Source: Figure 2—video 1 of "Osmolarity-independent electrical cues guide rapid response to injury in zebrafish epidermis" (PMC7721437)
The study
The authors tear the tailfin of living, anaesthetised zebrafish larvae with a fine glass needle (laceration), film the basal layer of the two-layered epidermis, and test which physical cues from the surroundings start the wound response.

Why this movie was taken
It compares lacerated tailfins of 3-day-old larvae in different media. Left, Hypo: E3 freshwater medium (about 12 mOsmol/l). Centre, Iso NaCl: E3 plus 270 mOsmol/l sodium chloride, close to interstitial fluid. Right: E3 plus 270 mOsmol/l of another osmolyte. The left and centre recordings repeat while the right panel changes, so the clock should restart; the right panel is blank in the first frame and Iso Sorbitol in the last. The study's other osmolytes are choline chloride, sodium gluconate and potassium chloride; their order here is not stated. Basal cells express LifeAct-EGFP (white), which labels filamentous actin. Confocal z-projections, 30 s apart; printed clock 0.0 to 19.5 min. Posterior is to the right. Scale bar 100 µm.

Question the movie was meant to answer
How do basal cell movement and actin distribution after laceration compare between media of different osmolarity and composition?

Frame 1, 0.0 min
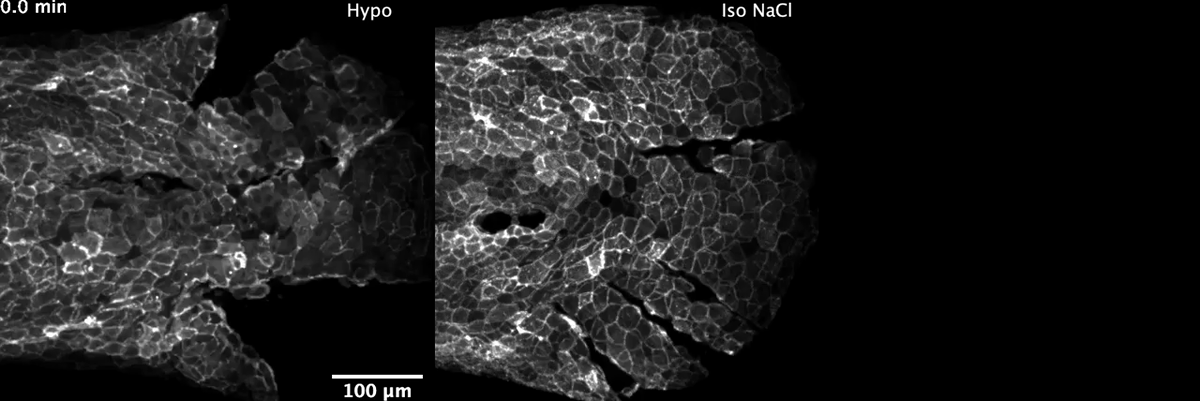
The zebrafish larval tailfin is covered by a two-layered epidermis. Its superficial cells form the tight-junction barrier to fresh water, and beneath them basal cells sit on the basement membrane and can crawl by extending actin-rich lamellipodia. LifeAct-EGFP reports filamentous actin in the basal cells only. The intact barrier separates interstitial fluid, near 270–300 mOsmol/l, from water of about 12 mOsmol/l. A tear lets that dilute water in, so cells may swell and salts may leak out, which changes the local electric field as well. Isosmotic NaCl removes most of both the osmotic and the ionic difference, and the other osmolytes should help separate the two cues.

Both fins are already torn. In fresh water, deep notches leave flaps on either side of the tail, while the fin in NaCl is split by narrow clefts running in from its margin. Basal cells in NaCl still form a polygonal mosaic with F-actin concentrated at their borders. In fresh water, many cells near the tears have a more diffuse signal and fainter borders, perhaps because they began responding, or were damaged, before recording started. The wounds differ in shape, and a single frame cannot show migration, so cell movement remains to be tested. The third fish is not yet shown.

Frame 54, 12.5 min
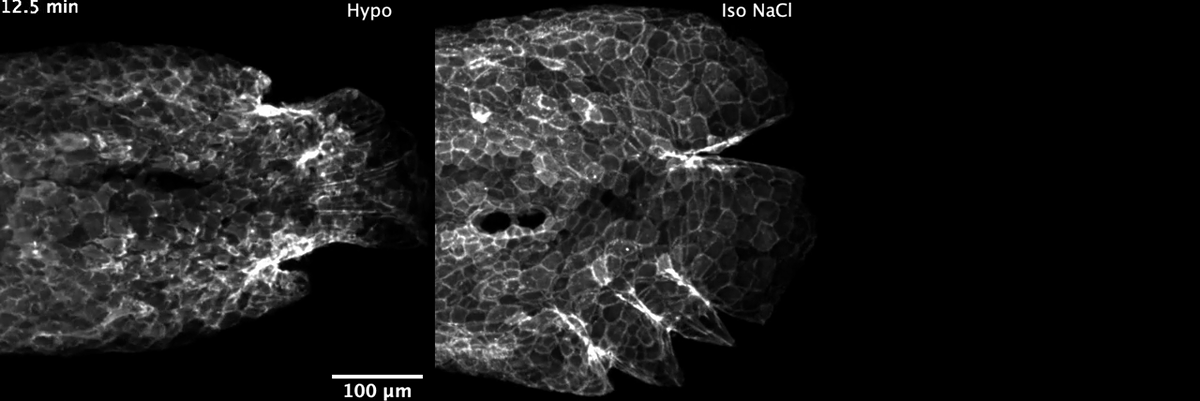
Fresh water sets the whole epidermal sheet moving toward the wounds, whereas isosmotic NaCl permits mainly a local response. In fresh water, basal cells up to nearly 200 µm headward of the notches gather F-actin into bright patches and tail-crossing streaks by 1–2 min, consistent with lamellipodia, although single protrusions are not resolved. The cells stream tailward, fastest at about 3–4.5 min: those nearest the notches reach roughly 11 µm/min and travel 50–60 µm, and those 150 µm away still travel nearly 20 µm. They slide past a midline gap that stays in place, so this is not drift of the whole tail. The flaps fold in by 4–4.5 min, the fin narrows, and cells compact behind dense F-actin at the notches. Movement largely stops by about 9 min. The distal fin is left sparse and streaked, probably as its cells are drawn out or stretched.

In NaCl, F-actin lines the tears within 0.5–1 min. The largest cleft first gapes, then it and the others narrow into bright seams, probably by actomyosin contraction and local crawling, and the strips between them are drawn in. Headward of the clefts, the mosaic moves only a few micrometres. Wound-edge actin assembly therefore does not require dilute water, but the long-range response appears to. These two media cannot separate osmotic from ionic or electrical cues, and wound shape also differs.

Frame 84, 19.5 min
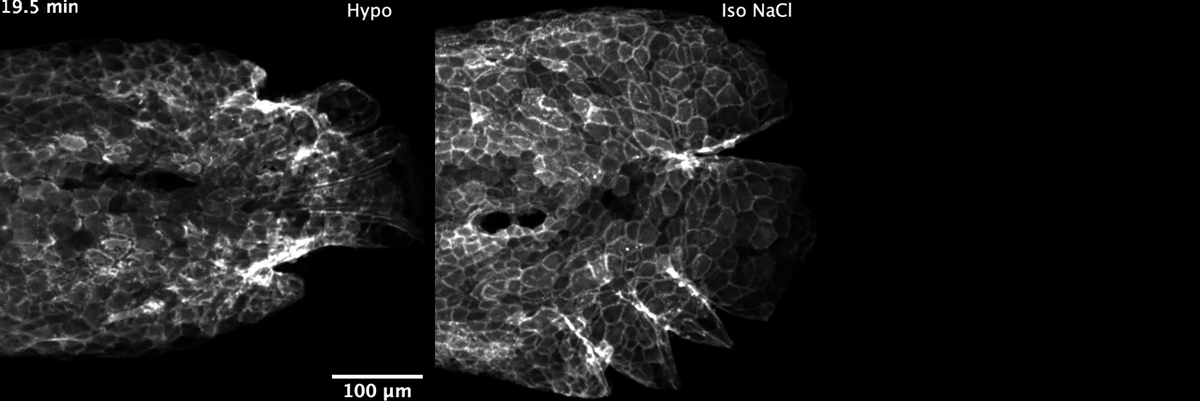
In fresh water, the fast tissue-wide phase is over, and basal cells are now mostly settling and remodelling locally. Cells around the notches stay packed behind dense F-actin and move less than about 1 µm/min. Farther from the tears, many of the bright patches fade and more cell outlines become readable, consistent with fewer protrusions and cells re-forming a sheet, although bleaching could contribute to the fading. The fin also widens again by roughly 10 µm, regaining part of the width it lost, so some of the earlier contraction is probably relaxing.

Tension probably persists around the wounds: a curved F-actin band becomes clearer beside one notch, the torn distal lobe next to it rounds up, and straight streaks sharpen along the distal fin. These streaks may be stretched cells or folds aligned with the fin's collagen-like rods.

In NaCl, the seams keep their F-actin and the mosaic barely moves. The long-range response has therefore not simply been delayed within 19.5 min.

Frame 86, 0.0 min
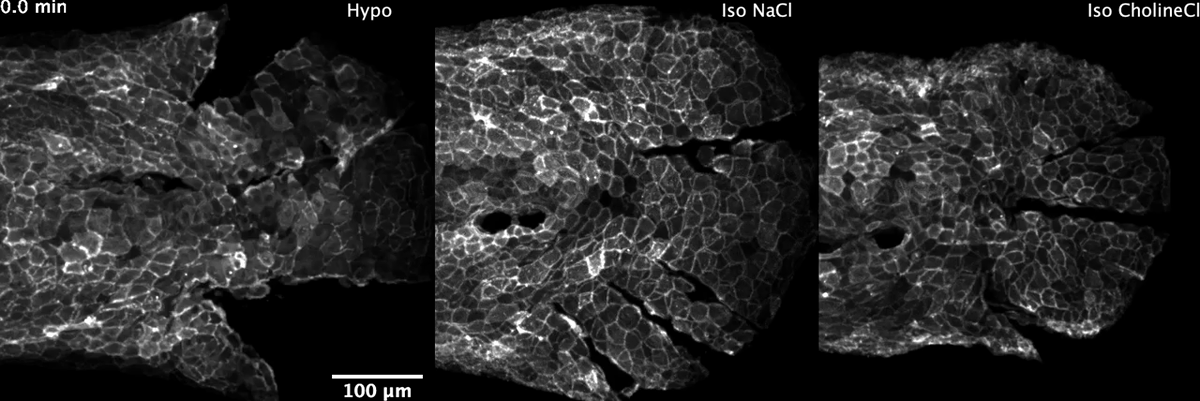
Choline chloride now tests whether sodium itself keeps the epidermis quiet. This medium nearly matches interstitial osmolarity and remains salty and conductive, but choline replaces most of the added sodium, so a steep sodium difference remains across the tear. If low sodium at the wound triggers the long-range response, these basal cells should mobilise; if osmolarity or overall ionic strength matters more, they should behave as in NaCl.

At this starting point the torn fin in choline resembles the one in NaCl: narrow clefts run in from the distal margin, and most basal cells keep a polygonal mosaic with F-actin at their borders. The wound edges carry no dense, continuous F-actin band yet. Bright cells and a patchy signal along one side of the tail are already present, so they cannot be called a response to choline without later frames.

The reopened tears in fresh water and NaCl are simply those recordings restarting, not wounds reopening.

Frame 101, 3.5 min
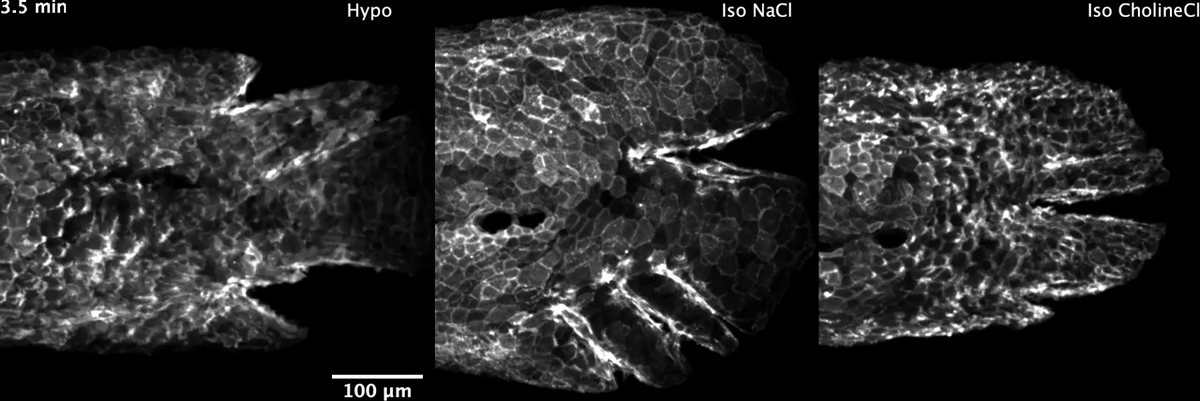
Basal cells in choline chloride launch a long-range response, so matching interstitial osmolarity and keeping the medium salty are not enough to hold this epidermis quiet. F-actin first strengthens at cell borders near the clefts within about a minute. By 2–3 min, bright patches and streaks reach well over 100 µm headward of the tears, replacing much of the mosaic. The sheet is already moving: near the cleft bases, cells shift tailward at up to about 5 µm/min at 1–2 min and have travelled about 12 µm by 3.5 min, while the torn lobes narrow and crowd together. This resembles the response in fresh water, where movement is larger; protrusion and contraction probably both contribute. A group of cells near the midline, farther toward the head, still keeps polygonal outlines.

In NaCl, F-actin lines the tears within 0.5–1 min, yet distant cells barely move; one cleft even gapes wider, probably from tissue recoil. Bulk swelling thus seems unnecessary for the response, favouring a sodium-dependent or electrical cue. However, choline could act pharmacologically, and this is one fish.

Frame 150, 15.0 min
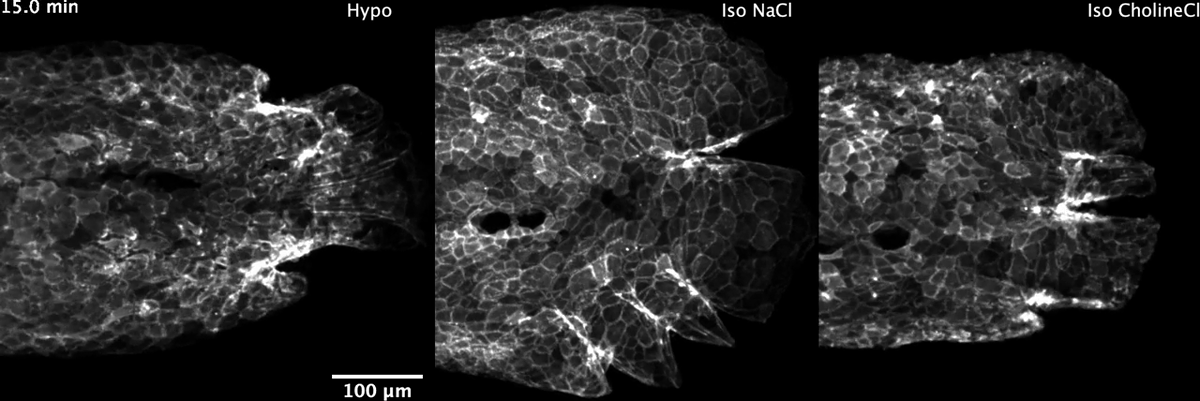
Basal cells in choline chloride complete a transient response: they mobilise, gather at the wounds, then settle back into a sheet. Tailward movement slows from about 4 min and ends near the cleft bases by about 7 min, after roughly 20 µm. Bright F-actin patches persist at 5–7 min, thin out by 9–11 min, and give way to polygonal outlines by 15 min. Because cell borders sharpen and wound F-actin stays dense, actin redistribution explains this better than bleaching alone. Probably lamellipodia retract as cell junctions regain prominence, but neither is resolved.

The tissue contracts and then relaxes along with this pulse: near the cleft bases the fin narrows by about a fifth, to its minimum near 5.5 min, and has regained roughly half of that loss by 15 min. F-actin meanwhile concentrates at the cleft bases, the main cleft shortens from its base without closing fully, and the lobe ends draw slightly headward, so tissue on both sides converges on these foci. Crawling and actomyosin contraction could both drive this.

Fresh water follows a similar course, with early compaction and then slower remodelling. In NaCl, clefts narrow into seams and nearby tissue shifts, but distant cells never mobilise. Choline thus reproduces the pulse, not just its onset, although its cause, low sodium, altered fields or choline itself, remains open.

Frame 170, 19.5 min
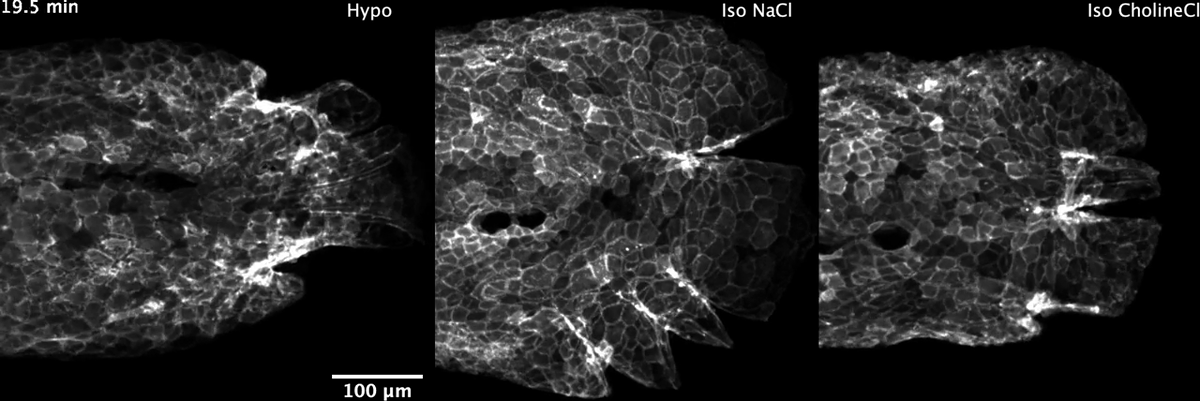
Basal cells in choline chloride have left the migratory phase and now mostly consolidate the sheet. Far from the tears, the remaining bright F-actin patches dim slightly and more polygonal outlines become readable, with no second wave of movement. At the wounds, F-actin stays dense and the main cleft shortens only a little more at its base, probably through slow local contraction.

The main cleft is still open, so the long-range response subsides without complete gap closure. Perhaps the epidermal sheets on the fin's two faces join along the torn edge, or unlabelled superficial cells restore the barrier, removing the cue; adaptation of the cells could also end it.

Fresh water likewise shows late, local remodelling around the notches, while the NaCl mosaic remains nearly still. Similar osmolarity but different outcomes in NaCl and choline argue against bulk osmotic swelling as a necessary trigger. Another osmolyte is needed to separate sodium or electrical effects from effects of choline itself.

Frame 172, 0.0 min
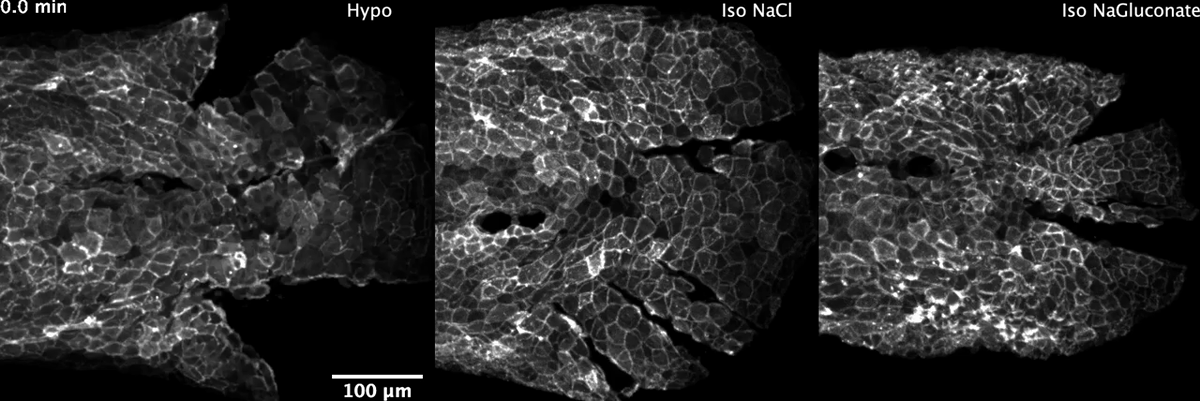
Sodium gluconate now makes the reverse swap to choline chloride: sodium stays high outside the torn fin, while gluconate, a larger and slower anion, replaces most of the chloride. Osmolarity again nearly matches interstitial fluid. If a steep sodium difference drives mobilisation, these basal cells should stay as quiet as in NaCl. If they mobilise, sodium loss cannot be the sole trigger, and a chloride-dependent or electrical cue, or an effect of gluconate itself (it weakly binds calcium, for example), would need considering.

At this starting point, two open clefts divide the distal fin into three lobes. Most basal cells form a polygonal mosaic with F-actin at their borders, and no dense F-actin band yet lines the wounds. Irregular bright patches already lie along both sides of the tail, so they cannot be counted as a later response to gluconate.

The fresh water and NaCl recordings have simply restarted.

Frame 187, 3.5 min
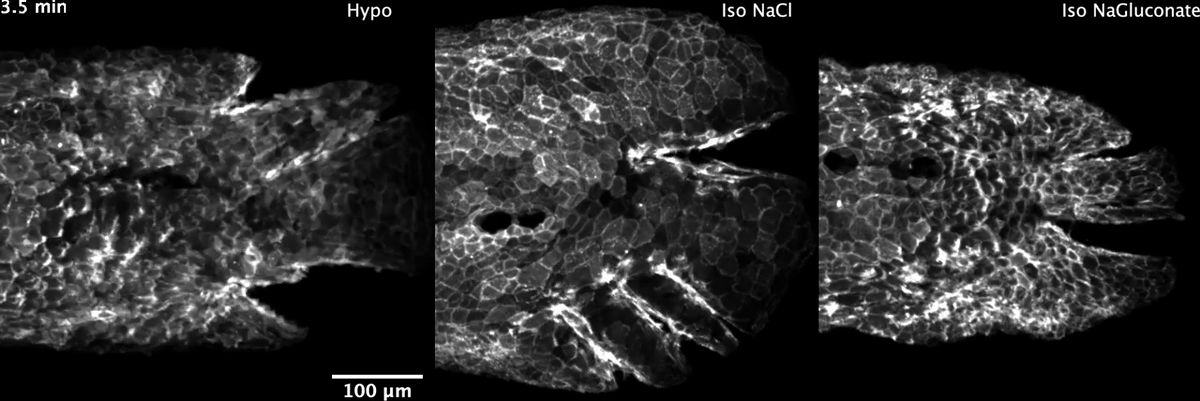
Basal cells in sodium gluconate mobilise despite plentiful external sodium, so steep sodium loss cannot be the sole trigger. F-actin thickens at cell borders around the cleft bases within about a minute. By 2–3.5 min, bright borders and patches extend well over 100 µm toward the head, and cells there look smaller and more crowded. The sheet creeps tailward and the fin narrows at a steady 3 µm/min or so, while the side lobes draw toward the midline, narrowing one cleft. Crawling and contraction probably combine; single lamellipodia are not resolved. Larger polygonal cells near the midline, farther toward the head, change little.

Fresh water follows the same order, but moves faster: borders brighten, outlines break into streaks, and flaps pull in. In NaCl, F-actin again assembles mainly along the tears.

Replacing either ion thus permits mobilisation, which weakens the sodium-only reading of choline. An electrical cue remains plausible, because either substitute would change the diffusion potentials and currents at the tear, although a slow cation and a slow anion should shift a simple diffusion potential in opposite directions. Separate effects of each substitute, such as calcium binding by gluconate, and variation between single fish remain possible.

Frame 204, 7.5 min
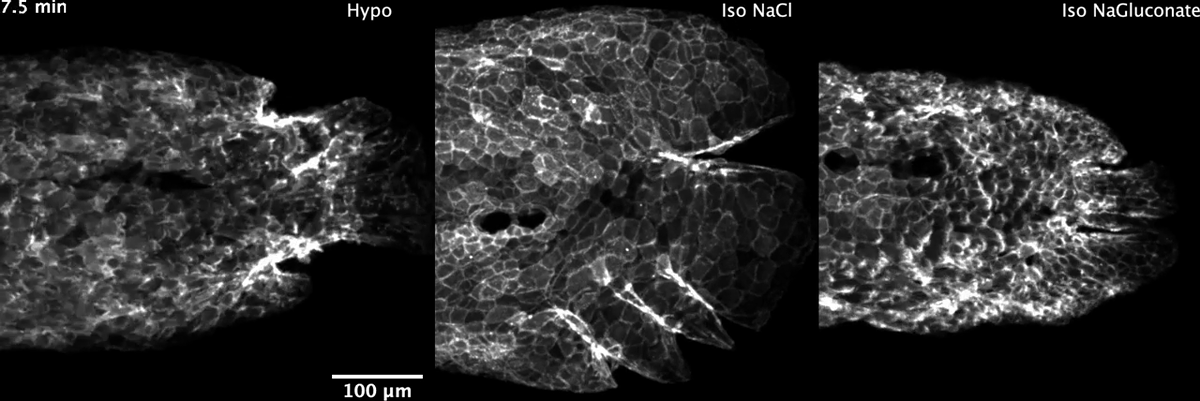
Basal cells in sodium gluconate sustain and extend their mobilisation, so plentiful external sodium has not merely delayed or shortened it. Behind the clefts, continuous polygonal borders give way to short, one-sided F-actin arcs and patches, as expected if cells polarise and extend lamellipodia, though these are not resolved. This pattern reaches farther toward the head, into midline tissue that was quiet at 3.5 min; a few cells beside the midline gaps keep their outlines. The side lobes press against the middle one, and both clefts shorten from their bases and narrow to slits, probably through crawling and contraction together.

In fresh water, the flaps finish most of their inward movement by about 5 min; F-actin then thickens around the notches, while the distal fin becomes sparse and streaked. In NaCl, clefts also narrow into F-actin-rich seams, yet distant cells remain a mosaic. Gap narrowing therefore needs only a local response; long-range mobilisation is what distinguishes the media.

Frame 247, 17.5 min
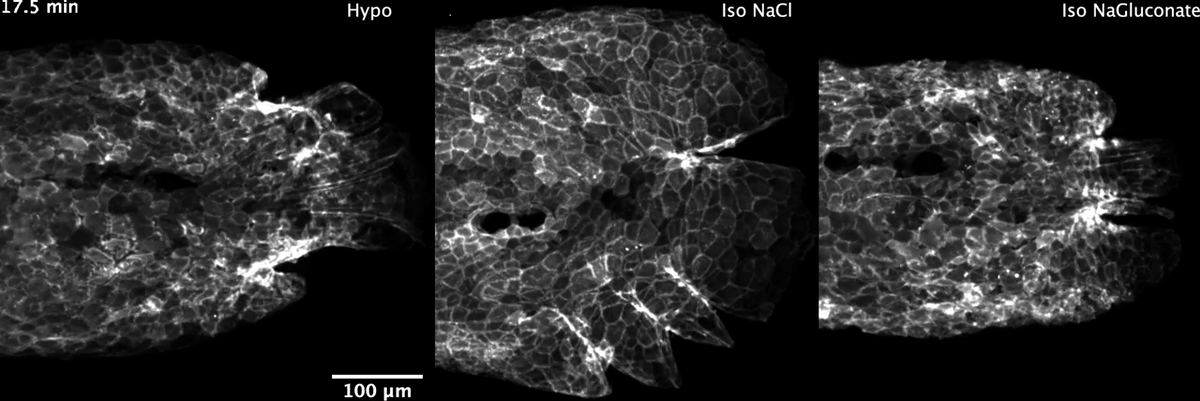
Basal cells in sodium gluconate pass from mobilisation to settling, so with high external sodium the response is still a transient pulse. Cells behind the clefts keep moving tailward at about 2–2.5 µm/min until roughly 12 min, for a total of nearly 30 µm, then slow to about 1 µm/min. One-sided F-actin arcs persist to about 10.5 min, fade first near the clefts, then farther toward the head, and give way to closed cell outlines by 16–17.5 min. Borders sharpen while wound F-actin brightens, so bleaching alone is unlikely; protrusions probably retract as junctions dominate again. Both movement and arcs last several minutes longer than in choline, a difference one fish per medium cannot interpret.

The fin is narrowest at about 7.5–10 min, having lost a fifth of its width near the clefts, and then widens again, so contraction relaxes as arcs disappear. F-actin gathers into dense foci at the cleft bases, which advance tailward, while one side lobe rounds back headward. Tissue from both sides therefore converges on the foci, probably by contraction there. The clefts gape wider beyond them, so their earlier narrowing was not sealing. The middle lobe becomes sparse and streaked, like the distal fin in fresh water, probably as cells leave it or stretch.

Fresh water likewise settles, its torn distal lobe rounding up. In NaCl, seams tighten slightly while the mosaic stays nearly still.

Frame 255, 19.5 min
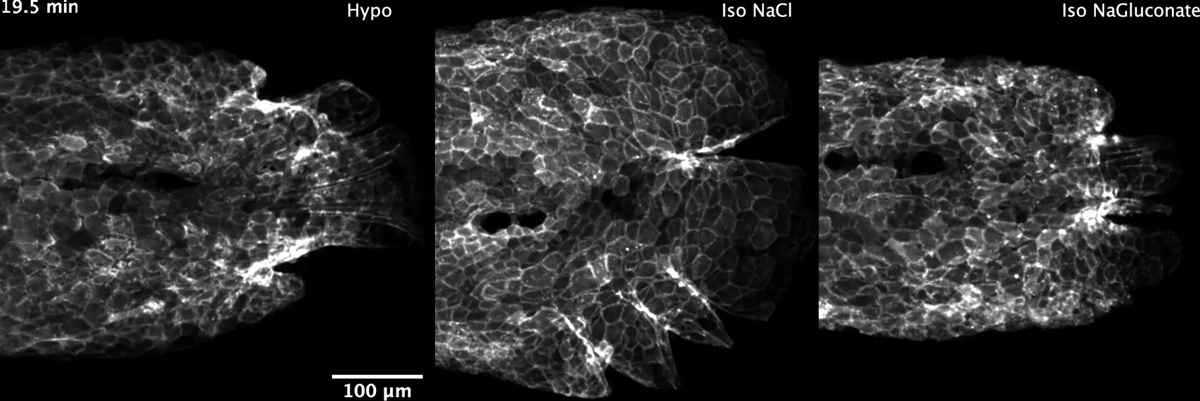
Basal cells in sodium gluconate are now mostly consolidating the sheet, with no second wave of movement. Behind the clefts, cells nearly hold their positions while some remaining F-actin patches dim and thin into closed polygonal outlines, as expected if the last protrusions retract and junctional actin dominates. Brighter, patchy cells persist along the sides of the tail, where some signal was present from the start.

The cleft bases keep their dense F-actin foci and the clefts stay open, so here, as in choline, mobilisation ends without complete gap closure. Tension probably persists at these foci even though the rest of the fin has relaxed from its narrowest state.

Fresh water shows only slight local remodelling and the NaCl mosaic is nearly still. Sodium gluconate therefore ends much as choline chloride did: both salts permit a transient pulse despite near-interstitial osmolarity. An uncharged osmolyte would next show whether mobilisation needs a salty, conductive medium at all.

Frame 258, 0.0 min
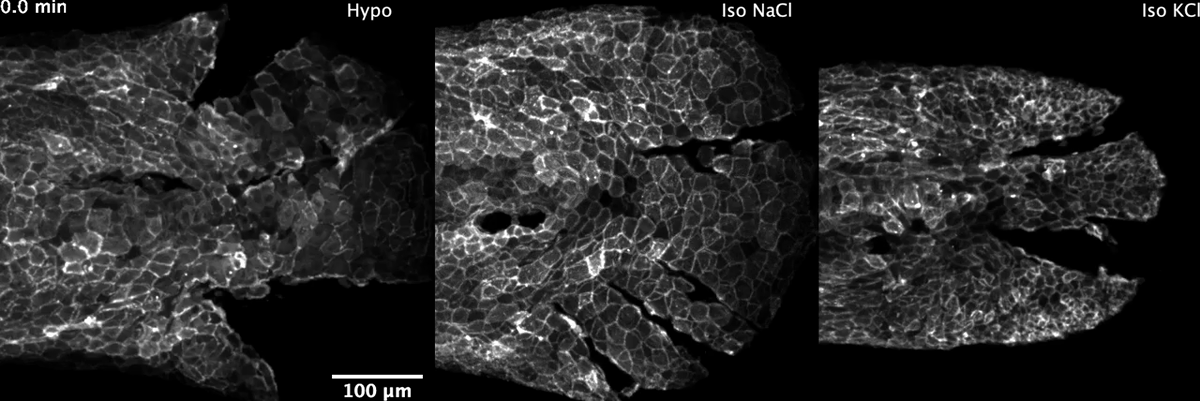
Potassium chloride now tests the sodium swap again, without choline. Osmolarity, conductivity and external chloride stay high, but potassium replaces the added sodium, leaving a steep sodium difference across the tear. If choline acted pharmacologically, these basal cells could stay quiet; if low sodium or an altered field matters, they should mobilise. However, high potassium should also depolarise exposed cells, so mobilisation would not prove a sodium cue. Potassium diffuses faster than sodium and choline more slowly, so simple diffusion potentials should have opposite signs in these two media. Potassium chloride and gluconate should share a sign, leaving choline as the exception, so a single field direction can be tested here, provided the skin does not select strongly between ions.

At this starting point, one wide and one narrow cleft divide the fin into three lobes. Most basal cells keep polygonal borders, elongated toward the head, with only thin F-actin along the wounds. Bright patchy cells near the midline and one side margin predate any response seen here.

Fresh water and NaCl have simply restarted.

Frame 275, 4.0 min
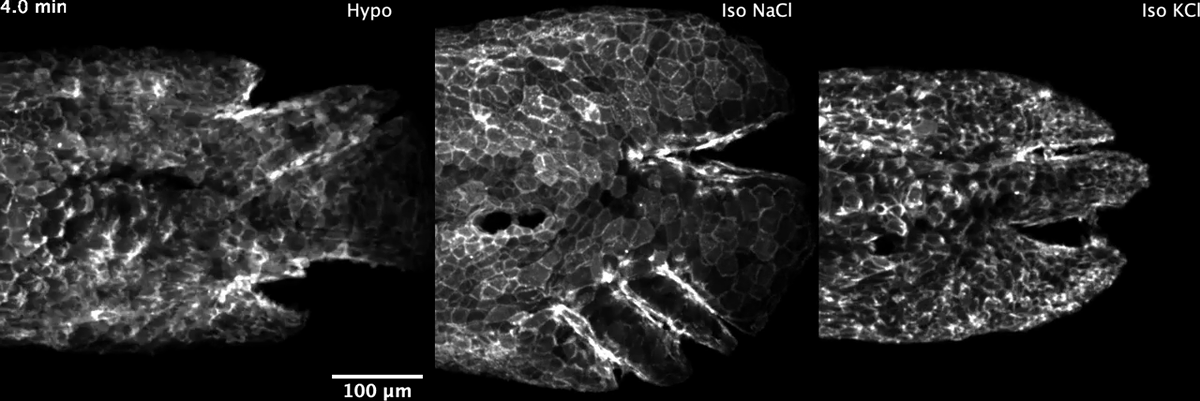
Basal cells in potassium chloride mobilise quickly and widely, so the response to low external sodium does not depend on choline as a drug. The sheet near the clefts is already moving tailward within the first minute, at about 5–7 µm/min, and slows to about 2 µm/min by 2–3 min, after roughly 10 µm. Borders brighten beyond the wounds by 1.5 min. By 2.5–3 min, much of the mosaic breaks into F-actin patches and short arcs, consistent with lamellipodia, and by 4 min these reach about 200 µm headward of the cleft bases. The side lobes draw toward the narrowing middle lobe, and one cleft becomes a slit lined with dense F-actin; crawling and contraction probably combine.

Fresh water shows streaks by 1.5 min, but its movement grows until about 4 min and goes much farther. The delay between tearing and filming is not known for each fish, so the earlier peak in potassium chloride may not be a faster response. In NaCl, F-actin lines the tears by 0.5 min while distant cells stay a mosaic.

Because potassium and choline should give opposite simple diffusion potentials, one field direction is unlikely to explain onset. Potassium could also mobilise cells by depolarising them, so different routes may converge. An uncharged osmolyte remains the cleaner test.

